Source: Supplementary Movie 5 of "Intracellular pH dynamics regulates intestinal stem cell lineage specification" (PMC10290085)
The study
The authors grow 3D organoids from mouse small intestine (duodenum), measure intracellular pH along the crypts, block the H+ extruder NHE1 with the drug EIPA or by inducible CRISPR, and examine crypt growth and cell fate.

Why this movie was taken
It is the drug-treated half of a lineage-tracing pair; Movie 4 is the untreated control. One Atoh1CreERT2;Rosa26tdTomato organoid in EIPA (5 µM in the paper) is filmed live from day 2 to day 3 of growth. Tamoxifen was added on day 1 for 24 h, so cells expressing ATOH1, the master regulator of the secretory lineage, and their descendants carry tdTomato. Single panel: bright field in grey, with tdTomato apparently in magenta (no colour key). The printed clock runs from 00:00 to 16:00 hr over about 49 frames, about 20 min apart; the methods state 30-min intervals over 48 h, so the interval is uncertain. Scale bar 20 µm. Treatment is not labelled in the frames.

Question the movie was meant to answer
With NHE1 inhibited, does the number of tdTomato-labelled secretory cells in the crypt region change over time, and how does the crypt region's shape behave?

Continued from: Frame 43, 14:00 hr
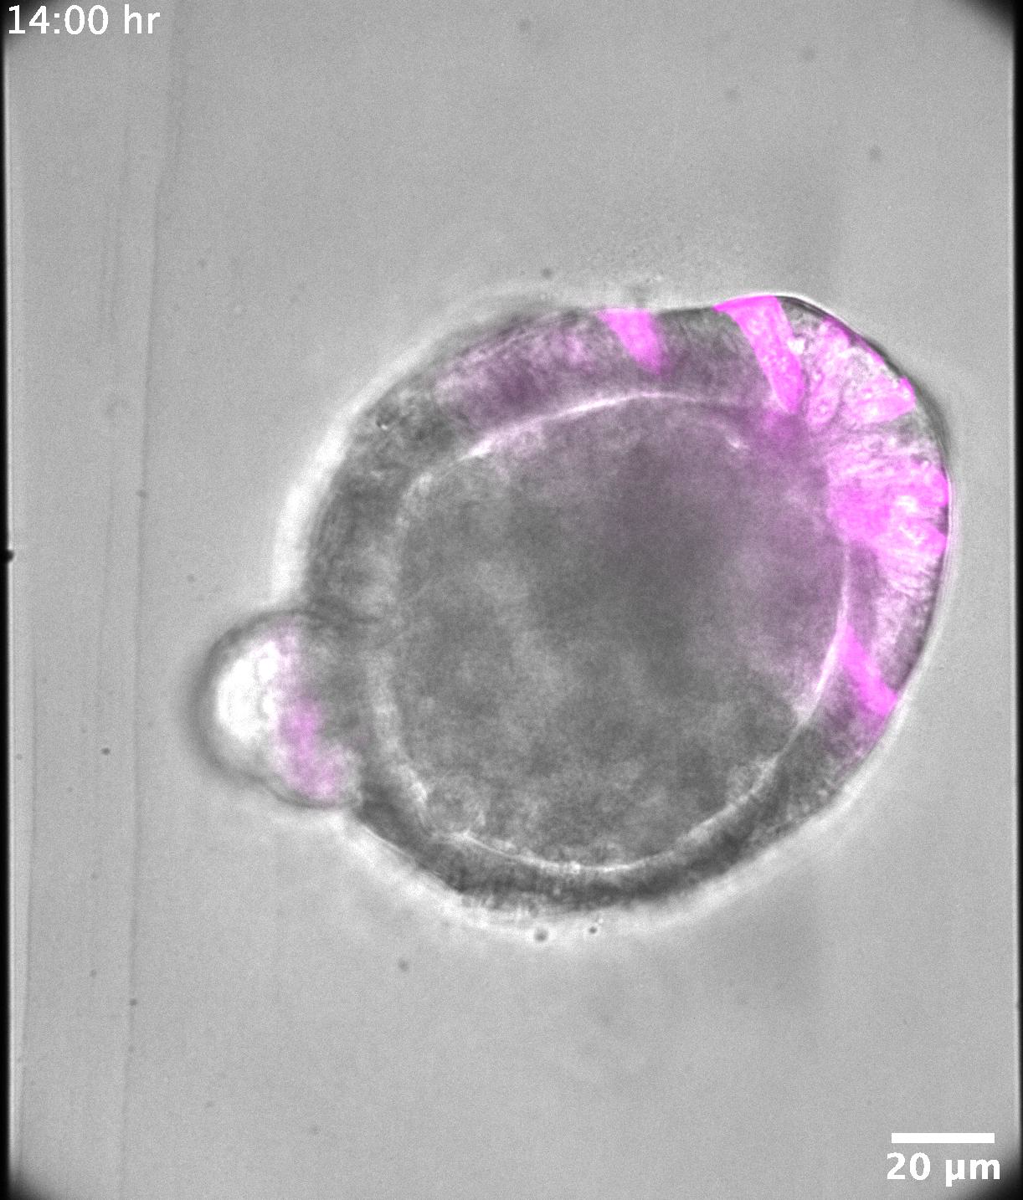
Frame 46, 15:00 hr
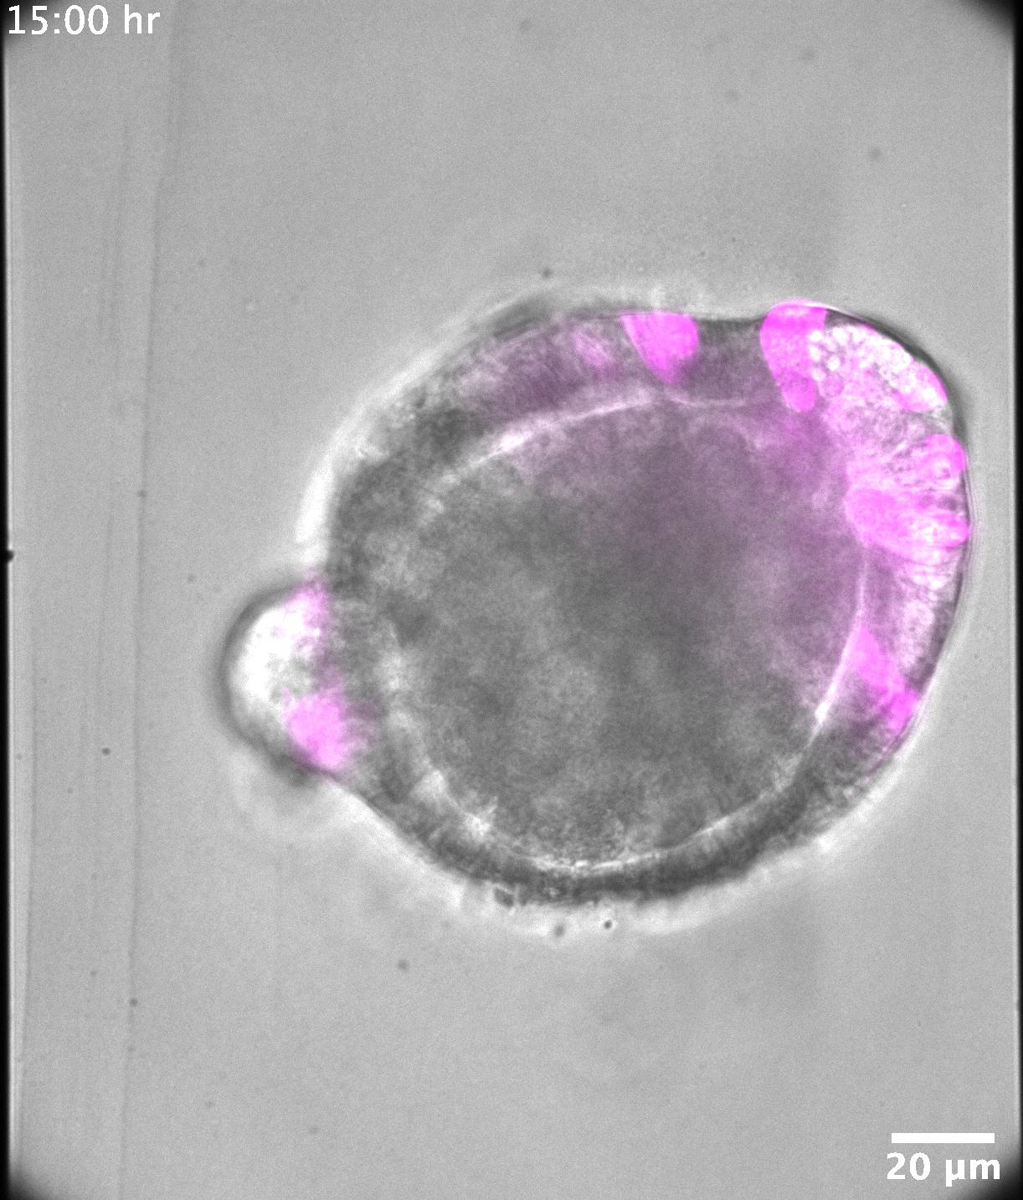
The bud now gives its best evidence for more than one secretory cell, though not for recent division. Its tdTomato band gradually resolves into a compact body about 12 µm across on one side of the base and a weaker patch on the other, roughly 23 µm apart. One cell is unlikely to span that distance, but the second could have lain out of plane from the start, and faint signal still links them. The bud does not lengthen. It shifts several micrometres along the wall, and the cleft beside the brighter cell opens into a slope, so the sharper neck at 14:00 was not lasting. Tilting explains this better than growth.

In the opposite cluster, refractile granules 2–3 µm wide become conspicuous beside a shortened, thickened labelled wedge. They strengthen the case for secretory maturation, possibly into Paneth cells, although vacuoles remain possible. The shoulder's flank-side concavity deepens as the slender flank cell broadens basally to about 14 µm. That keeps an early crypt bend possible, without a true bud or countable gain.

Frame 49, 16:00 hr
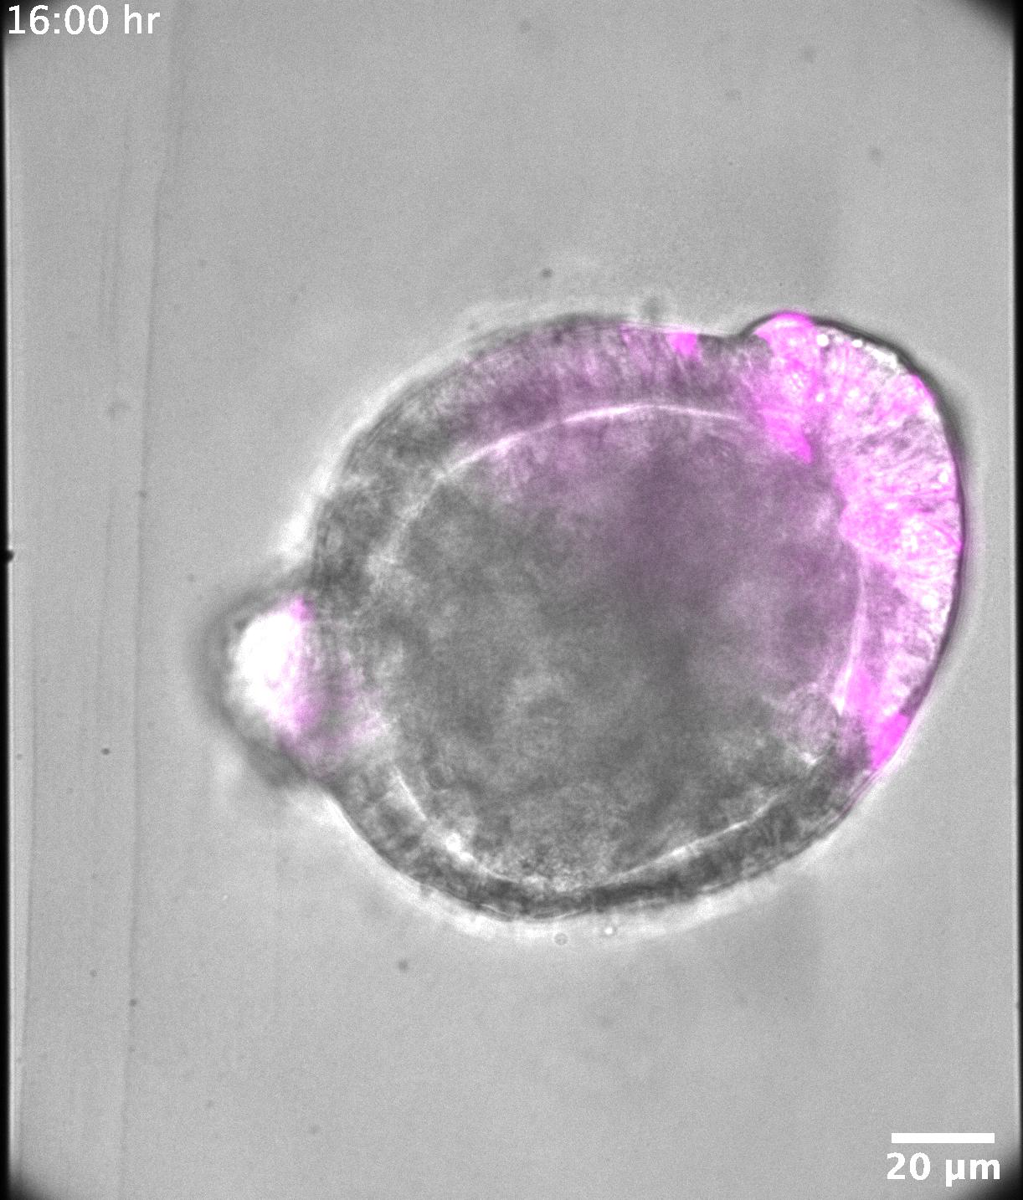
The opposite secretory cluster ends the movie closer to a crypt bud, with a longer labelled zone but no countable gain in secretory cells. Over three frames its flank-side concavity sharpens into a notch about 4 µm deep, while the thick labelled wedge beside it bulges basally. Tall cells converge on the lumen across the arc, so apical narrowing with basal expansion probably drives the bend. The cleft is one-sided, however. The wedges blur into a continuous granular tdTomato zone about 110 µm along the wall, against about 70 µm at 00:00. Haze over the lumen and flank shows that out-of-plane label now contributes. The slender flank cell shrinks to a basal spot, as it has reversibly before.

At the cluster's far edge, an unlabelled cell about 13–15 µm across rounds up against the lumen at 15:40, then blurs; mitosis or apical extrusion is possible.

The original bud fades to one diffuse labelled band, so its two secretory cells remain unconfirmed. Across 16 hours it never clearly elongates, whereas in the untreated partner movie the crypt tip advances about 20 µm over the same clock. That fits impaired crypt growth under EIPA, but one organoid of each kind cannot establish the drug as the cause.

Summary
The intestinal epithelium makes crypts when stem and Paneth regions bend outward and proliferate; low-Notch daughters expressing ATOH1 become secretory. Tamoxifen labels ATOH1-expressing cells and their descendants with tdTomato. EIPA should acidify cells by blocking NHE1, although pH was not seen. From 00:00 to 05:20 the main body swelled steadily, its cross-section growing by about 30% while its walls thinned, consistent with fluid accumulation. It then shrank in three abrupt steps, seen at 05:40, 06:20 and 07:20, back to about its starting cross-section. Clear wall thickening came only with the last step; focus also changed, but the same flank cells stayed in section, so the contraction is probably real. The original bud sharpened its neck but never clearly elongated. It held one clear labelled cell early, then two ambiguous bodies or patches around 04:40–05:00, 09:00 and 15:00. Flank cells repeatedly changed shape yet stayed in the wall. The opposite secretory cluster stayed apically convergent, began bulging around 11:00 and gained a one-sided notch by 16:00. Its tdTomato zone, steady or shrinking until 08:40, grew to about 110 µm along the wall, from 70 µm at the start. This probably mixes added cells, late reporter build-up and changed focus.

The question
The movie answers this partly. In the original bud, no lasting increase is proven: one tdTomato cell is clear at 00:00 and 03:40, another labelled sliver is possible at 06:20, and two cells are likely at 15:00, but by 16:00 the label is a diffuse band in a blurred bud. The bud remains short and rounded. In the opposite crypt-like region, separate wedges become a continuous labelled zone whose area in section, blur included, roughly triples from 00:00 to 16:00. An increase there is possible, but not countable. This region bends outward late, without becoming an elongated crypt.

In the untreated Movie 4, the crypt tip advances about 20 µm and distinct labelled cells come to span its neck and middle. Its labelled area also falls early, then rises to about 2.5 times the starting value. The pair therefore differs in crypt shape and in how clearly new cells can be separated, but not in showing a late rise in label. One organoid of each kind, in changing optical sections, cannot show that the drug caused the difference.

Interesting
First, the opposite secretory region bends late (11:00–16:00) despite the drug. Apical narrowing may continue, or NHE1 inhibition may be incomplete. Confidence is moderate for the bend and low for its cause. Three-dimensional imaging of myosin and cell shape, with a pH sensor and NHE1 knockout, would test this.

Second, granules and vacuole-like inclusions appear in labelled cells, conspicuously at 15:00. Some ATOH1-lineage cells may mature under EIPA, as granular cells also appear in the untreated crypt. However, EIPA can cause marked vacuolation independently of NHE1 in cancer-cell spheroids (PMC7118118). Confidence is low. Lysozyme and MUC2 staining, with an NHE1 knockout and tamoxifen pulses before and after drug addition, would separate these.

Third, the lumen swells gradually and empties abruptly. In other intestinal organoids, lumen shrinkage is needed when budding begins, and early inflation impairs it (PMC11999871). Here the swelling could have opposed budding, and the new bend appears only about four hours after the last clear contraction. EIPA could also alter ion and water transport. Confidence is moderate to high for the size change and low for the mechanism. Volume imaging, luminal puncture and blocking CFTR-driven secretion, each with and without EIPA, would test this.

